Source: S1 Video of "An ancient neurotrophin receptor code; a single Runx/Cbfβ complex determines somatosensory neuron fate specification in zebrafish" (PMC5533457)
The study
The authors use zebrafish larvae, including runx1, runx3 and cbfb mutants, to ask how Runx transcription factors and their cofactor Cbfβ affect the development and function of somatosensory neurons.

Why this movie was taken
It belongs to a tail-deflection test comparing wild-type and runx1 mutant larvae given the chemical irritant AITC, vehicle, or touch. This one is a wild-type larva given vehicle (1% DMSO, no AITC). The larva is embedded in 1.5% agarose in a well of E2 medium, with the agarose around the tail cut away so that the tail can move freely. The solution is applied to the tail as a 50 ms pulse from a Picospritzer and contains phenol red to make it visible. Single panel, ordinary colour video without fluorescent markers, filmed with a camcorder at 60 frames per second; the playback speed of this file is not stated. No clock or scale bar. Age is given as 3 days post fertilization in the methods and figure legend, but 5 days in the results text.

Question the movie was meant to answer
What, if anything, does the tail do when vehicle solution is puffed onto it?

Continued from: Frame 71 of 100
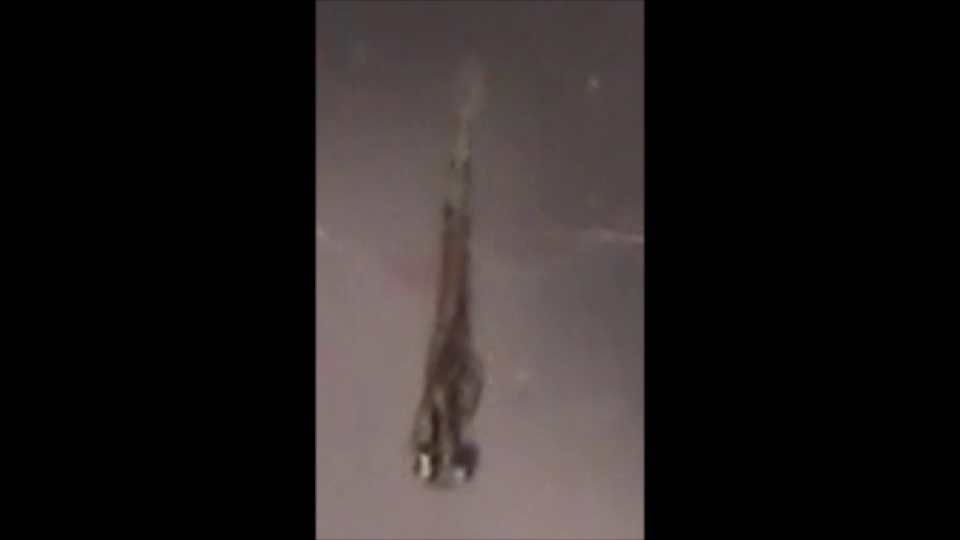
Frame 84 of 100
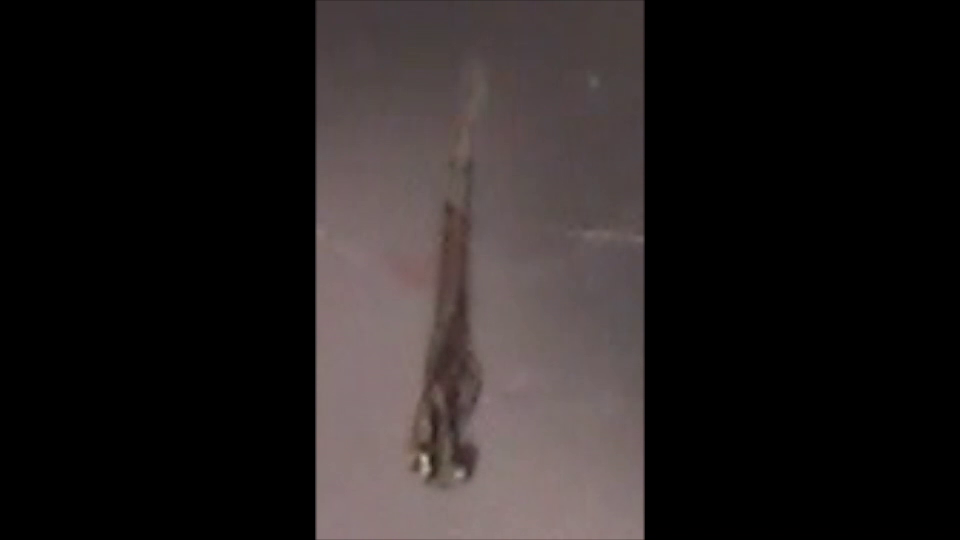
The larva is letting its tail settle back without a swim or escape. The fin closes most of its remaining displacement within about eight frames, slowing as it nears the resting line, while the eyes and trunk stay put. This decelerating, one-way return without a beat or overshoot favours a tail pushed by fluid and recoiling on its own elasticity in viscous water, though a weak contraction relaxing could look similar. In companion movies, runx1 mutant tails also jump away from the puff and settle back in one direction, whereas a wild-type tail puffed with AITC is pushed and then, about nine frames later, folds past a right angle and beats.

The pink patch beside the trunk has grown denser, and the flank beside it is tinted while the anterior trunk is not. It is therefore very probably phenol red, and because it appeared with the deflection, the puff arrived then. If each frame is one camera frame, about 280 ms have passed, ample for an escape. Touch and flow sensors may have fired, but evidently not enough to recruit visible motor output, and vehicle without AITC gives TRPA1 neurons no known strong agonist. The tail tip shows no tint, so exposure there remains uncertain.

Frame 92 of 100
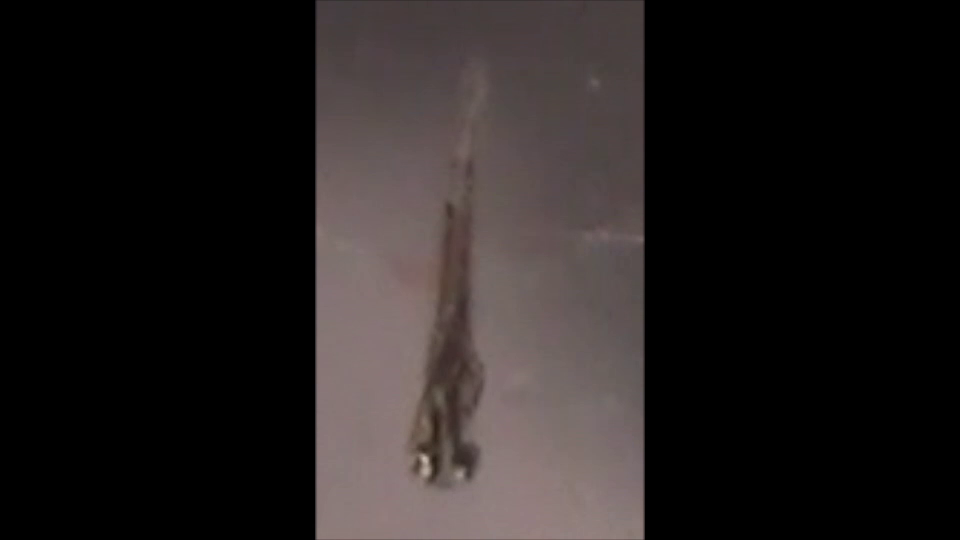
The larva is at rest again: the settling of its tail has stopped, and the pigment stripes and pale fin hold one line through the whole interval without a beat, recoil or new bend. The spinal circuit therefore shows no delayed swimming output. If each frame is one camera frame, more than 400 ms have now passed since the first small deflection. In other work, water pulses strong enough to trigger an escape do so within about 30 ms in larvae mounted with the tail free (PMC6449028). The wild-type AITC companion had begun beating well within the present delay. Slower irritant-like responses are not fully excluded.

The pink patch beside the trunk stays in place and grows paler at its densest point while remaining about as large, as phenol red diluting into water would. The flank beside it keeps its tint. The patch lies slightly headward of the presumed agarose edge and does not envelop the fin. Vehicle has therefore probably met the skin near the base of the free tail in dilute form, and the stillness is moderate evidence that it does not drive the circuit.

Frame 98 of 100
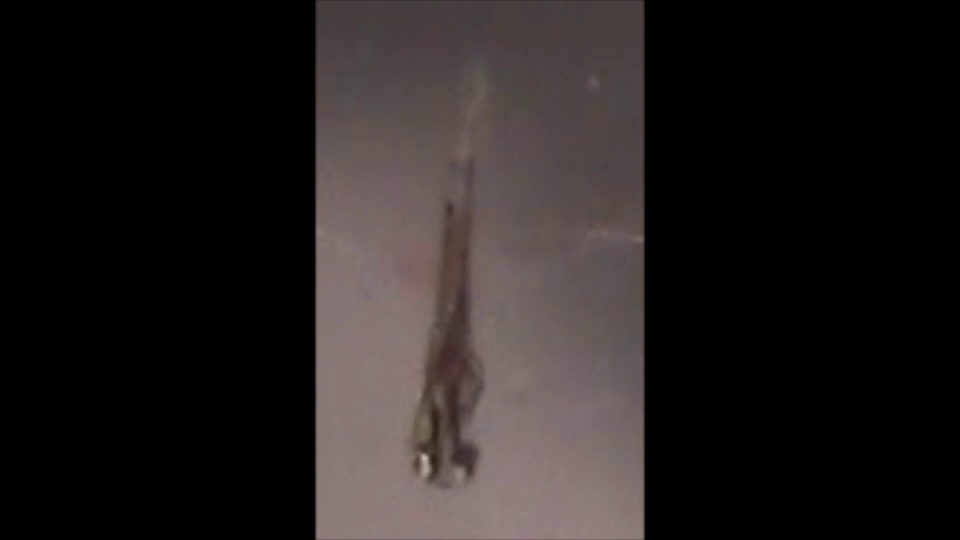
The larva stays at rest as the movie nears its end. Its muscle segments, pigment stripes and fin hold one line, and the head and trunk do not shift against the agarose, so the spinal circuit still shows no delayed swim bout. If each frame is one camera frame, about half a second has passed since the small deflection. That makes a fast, touch-like response to it very unlikely, but says less about slow chemical irritation.

The pink patch and the flank beside it keep their tint, while the anterior trunk's tone varies only as much as it did before the puff. The patch has barely drifted since it appeared, which is how dye behaves in this assay: in a companion movie, the cloud left by a puff also stays beside the tail almost unchanged. In the nearly still fluid around a mounted larva, mixing after a 50 ms pulse is slow, so the skin near the patch has probably been exposed for much longer than the pulse itself. Any sensory firing this evoked has not visibly recruited motor neurons.

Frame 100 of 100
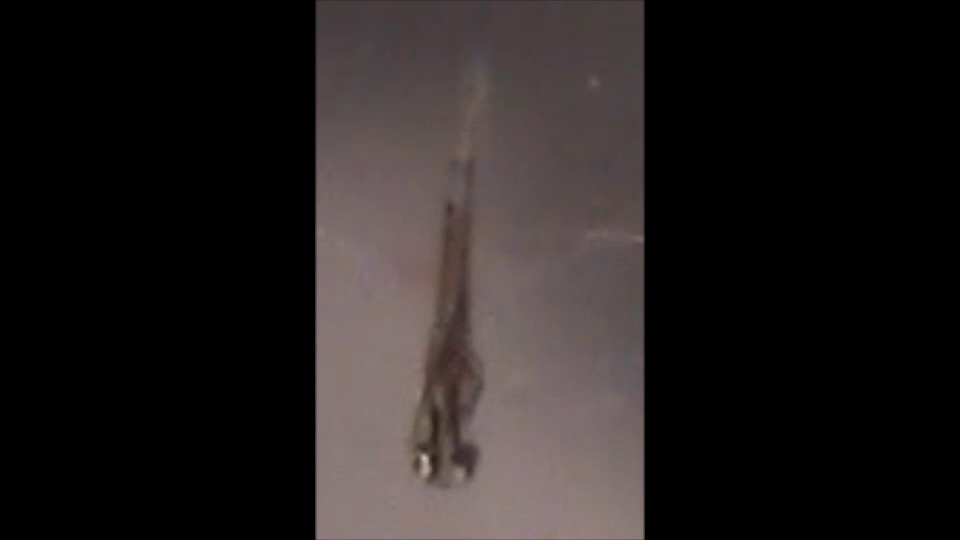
The larva ends the movie at rest, with its muscle segments and fin in line and its head steady in the agarose. These last pictures are near-repeats of one another, so they confirm the final posture but add little time in which a response could have shown.

Across the whole movie, the tail made only one shallow deflection, within two frames, and then returned in one direction at a slowing rate, without any left-right beating. That pattern best fits fluid pushing an elastic tail, although a weak one-sided contraction is not excluded. The phenol red patch appeared with the deflection, so the deflection very probably marks the puff. Touch and flow endings in the skin, if they fired at all, did not drive visible swimming, as expected for a vehicle that lacks the TRPA1 agonist AITC.

The limits are delivery and time. The dye tints the water and flank near the base of the free tail but not visibly the tip, so the dose at most tail endings is unknown. The movie also stops about half a second after the deflection, if each frame is one camera frame, leaving slower responses untested.

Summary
A larva's tail skin carries sensory endings that respond to touch or chemicals, and its flank carries flow-sensing hair cells. In other work, their signals reach spinal and hindbrain circuits, which excite muscle on one side and inhibit the other, producing tail beats.

Here the larva rested through about frame 65, its tail in line with its trunk. In frames 66-67 (about 1.1 s if each frame is one camera frame, which is unconfirmed), the free tail tilted by a few degrees, almost as one piece, away from the side of the rounded outline by the anterior trunk, while the eyes stayed put. The tip moved about 2-3% of body length. Frames 68-69 nearly repeat frame 67 and frame 70 is blank, so the next moments were not observed. By frame 71 the tip was about halfway back, and by about frame 78 it was close to its resting line, where it stayed to frame 100. No alternating beats were seen. A patch of tint, very probably phenol red, appeared beside the trunk at frame 67, grew denser until about frame 85 and then paled in place, and the flank beside it was tinted too. Fluid pushing an elastic tail fits best, though weak one-sided contraction remains possible.

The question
The tail makes one small deflection when the puff arrives and settles back; it does not visibly swim or escape. No delayed response follows in frames 84-100. Companion movies, each of a single larva, support the passive reading. Puffs onto runx1 mutants, which are reported not to respond, also make the tail jump and settle back in one direction. A wild-type tail puffed with AITC is pushed, then folds past a right angle and beats from about nine frames later. The vehicle larva was watched for more than thirty frames without such bends. This is consistent with vehicle failing to drive strong motor output. The limits are that dye reached the flank near the base of the free tail but not visibly the tip, that about four frame intervals around the blank were unobserved, and that recording ends about half a second after the puff. One larva cannot show how often vehicle evokes movement.

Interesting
1. The tail jumped within two frames and returned over about ten, slowing as it went and without overshoot. This looks like elastic recoil damped by water, though a weak contraction relaxing could resemble it. Direction does not decide, because larvae touched on one side also bend away from it (PMC4904276). Puffing larvae paralysed with α-bungarotoxin would test it: an unchanged deflection would be passive.

2. A visible tail displacement evoked no swimming. Yet in other work, brief water pulses to the head of 3-4 day larvae trigger escapes once they exceed a threshold (PMC6449028), and flow sensed by tail hair cells helps start swimming bursts (PMC3343021). This puff was probably below that threshold, or tail endings are less effective than head endings; I am unsure which. Graded puffs with calcium imaging of Rohon-Beard, dorsal root ganglion and lateral-line neurons, plus motor nerve recording, would separate these.

3. The dye stayed beside the flank for the rest of the movie, so a 50 ms pulse probably exposes nearby skin for at least half a second. The endings at the base of the free tail may therefore meet far more solution than those at the tip. I am fairly confident of the lingering dye, less so of contact, because tint in front of or behind the translucent tail would look the same. A fluorescent tracer in the puff, filmed from the side as well, would map the exposed skin.

